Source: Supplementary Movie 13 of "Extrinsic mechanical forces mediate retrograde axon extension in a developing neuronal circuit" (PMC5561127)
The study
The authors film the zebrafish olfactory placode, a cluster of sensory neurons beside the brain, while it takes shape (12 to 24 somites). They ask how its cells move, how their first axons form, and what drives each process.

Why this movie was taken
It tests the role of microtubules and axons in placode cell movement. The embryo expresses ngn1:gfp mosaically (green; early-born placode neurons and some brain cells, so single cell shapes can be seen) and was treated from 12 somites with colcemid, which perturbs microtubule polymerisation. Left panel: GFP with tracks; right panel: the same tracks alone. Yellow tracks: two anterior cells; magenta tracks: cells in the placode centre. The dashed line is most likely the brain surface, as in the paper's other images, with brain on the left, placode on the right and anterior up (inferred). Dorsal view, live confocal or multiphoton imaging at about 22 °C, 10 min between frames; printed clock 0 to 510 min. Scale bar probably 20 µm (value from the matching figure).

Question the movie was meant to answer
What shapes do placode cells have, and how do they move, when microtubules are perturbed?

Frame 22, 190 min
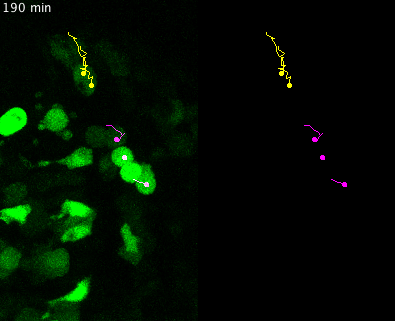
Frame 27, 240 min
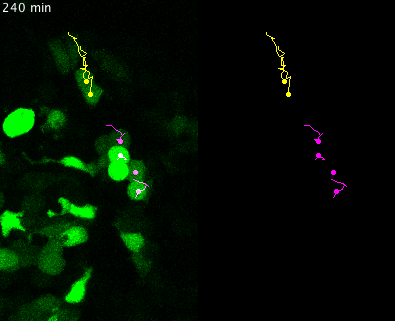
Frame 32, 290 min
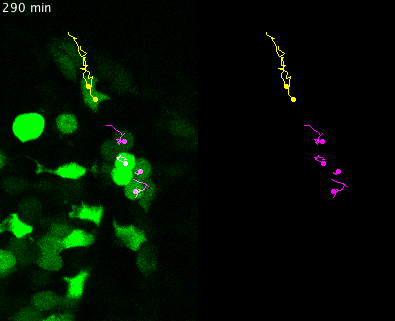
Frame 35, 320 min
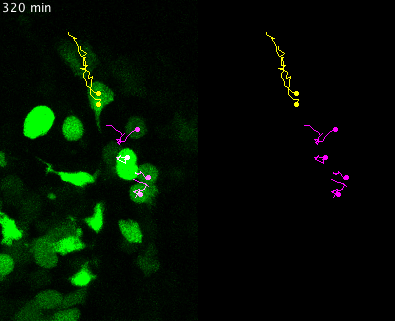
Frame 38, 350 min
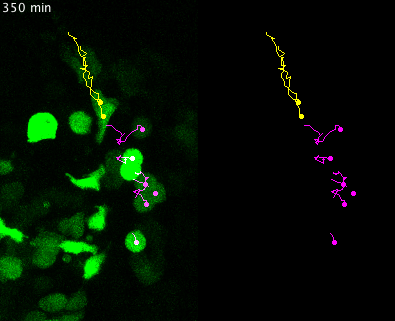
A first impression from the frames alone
Placode cells become spheres one at a time and stay spherical for hours while still moving laterally. Seen: angular cells become smooth spheres at different times (bright central cells about 150-170 min, posterior cell 320-330 min). None of the tracked spheres visibly re-elongates, sends out an axon or clearly divides by 510 min, yet their tracks go laterally. Established: colcemid arrests cycling cells in mitosis, and microtubule loss can also activate RhoA and round cells. Inference: staggered, lasting rounding looks more like each cell reaching mitosis than a common drug response. That would be notable for ngn1-positive cells expected to be young neurons, because it would mean some are still cycling. It would also mean that mitotically arrested spheres can be displaced laterally, presumably by their surroundings.

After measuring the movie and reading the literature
Drug-rounded placode cells: division arrest possible, not shown
In one drug-treated zebrafish embryo, six tracked nose-placode cells are round when tracked and end farther from the brain, as the paper already reports; whether they are stuck in division is untested here, and a fixed image in the paper gives only 2 of 5 such cells in its favour.

First, what could not be tested: the movie has no nuclear label, so whether its round cells are in mitosis cannot be decided. The nearest substitute, the paper's own DAPI image, gives 2 of 5 axonless ngn1:gfp+ cells overlapping condensed chromatin and 3 of 5 not, by eye, in one projected embryo. I have therefore lowered my confidence that most spheres are mitotic to about 45%.

What is seen: the posterior cell is angular until 320 min and spherical by 330 min (circularity 0.83 to 0.96), then stays so in 19 of 19 measured frames, about three hours. By eye, others round at about 100, 150, 170, 240 and 350 min. Late spheres that can be separated have aspect ratios of about 1.0-1.3; two medial cluster cells cannot be separated. Six of six tracked cells end about 7-23 um farther from the brain, while the drawn brain line moves about 1-2 um; several step back on the way. The bright pair overlaps too long to exclude division, and the dim anterior sphere shrinks in frame 54.

This is in the source paper. The authors write that many central cells become round and that the round, axonless cells move laterally like untreated ones, and they plot it for 14 cells in 4 embryos. They also show that ngn1:gfp+ placode cells divide, that colcemid leaves nuclei blocked in mitosis, and that placode shape is unaffected. In what I read, they do not say that the round cells are the blocked ones.

Arrest is plausible: rounding is fast in the one cell measured and staggered by eye, and rounded cells arrested for hours are known in zebrafish retina with spindle defects. Microtubule poisons arrest zebrafish embryo cells, and neurog1+ ear placode cells divide. Against it stand the 3 of 5, a GFP rise of about 22% in the posterior sphere that fits continued synthesis as well as reporter maturation, and cell size and GFP texture that do not discriminate. The marked fixed cells are often oval, so they may not match the movie's spheres, which cuts both ways.

The best reading is a mixture of arrested and interphase round cells. Passive carriage is the authors' inference and was not tested here. What remains is a small caution: chromatin of the round cells should be scored before treating them all as neurons without axons.

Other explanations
R1. Interphase rounding after microtubule or axon loss as the main cause, about 40%. For: 3 of 5 axonless cells without condensed chromatin. Against: staggered, fast onset, though differing drug sensitivity or position near the placode centre could stagger it too. Test (Rho-kinase inhibition, phospho-H3) not available.
R2. Neither class dominating, about 10%.
R3. Dying cells as main cause, about 3-5%. For: a brain-side cell fragments at 50-90 min, smooth bright DAPI balls are present, the dim anterior sphere shrinks in frame 54. Against: the other tracked spheres do not fragment or dim by 510 min.
R4. Normal rounding of somata leaving the brain, about 2%: the one separable Movie 12 soma is compact but less round, and keeps an axon.
R5. Projection, saturation or focus artefact, under 2%: an unsaturated sphere looks the same.

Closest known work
Nearest: PMC5561127 (source, opened): same movie, rounding, lateral motion, blocked nuclei and dividing ngn1:gfp+ cells. Left as new: only the staggered timing and the question whether the round cells are the blocked ones, which is unanswered.
PMC3814721 (opened): zebrafish retina, rounded mitotic cells arrested through 2-3 h movies in stil mutants; normal mitosis about 30 min. Differs: genetic cause, retina, no tracked displacement in passages read.
PMC6337621 (opened): microtubule poisons induce mitotic arrest in zebrafish embryos by phospho-H3. Differs: no placode, no single-cell movement in passages read.
PMC5476427 (opened): neurog1+ otic placode cells divide (12 of 25 divisions after neurog1 onset). Differs: ear, no drug.
PMC5749950 (opened): single mitoses in example olfactory lineages from 12 to 36 hpf. Differs: other reporters, no drug.

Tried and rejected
Sphere size as a test of undivided versus daughter cell: falls between classes. Nuclear GFP contrast: no clean change, clipped maximum projection. GFP accumulation as a sign of interphase: posterior sphere rises about 22%, dim anterior sphere does not rise; ambiguous. Half-maximum radius: spoiled by overlay and neighbours; one cluster track there jumped, so a check positions are used. Watershed of the medial cluster: merges two cells. Reading frames 19-20 as a division: cannot be told from two cells rounding together. Searches found no closer match than the source.

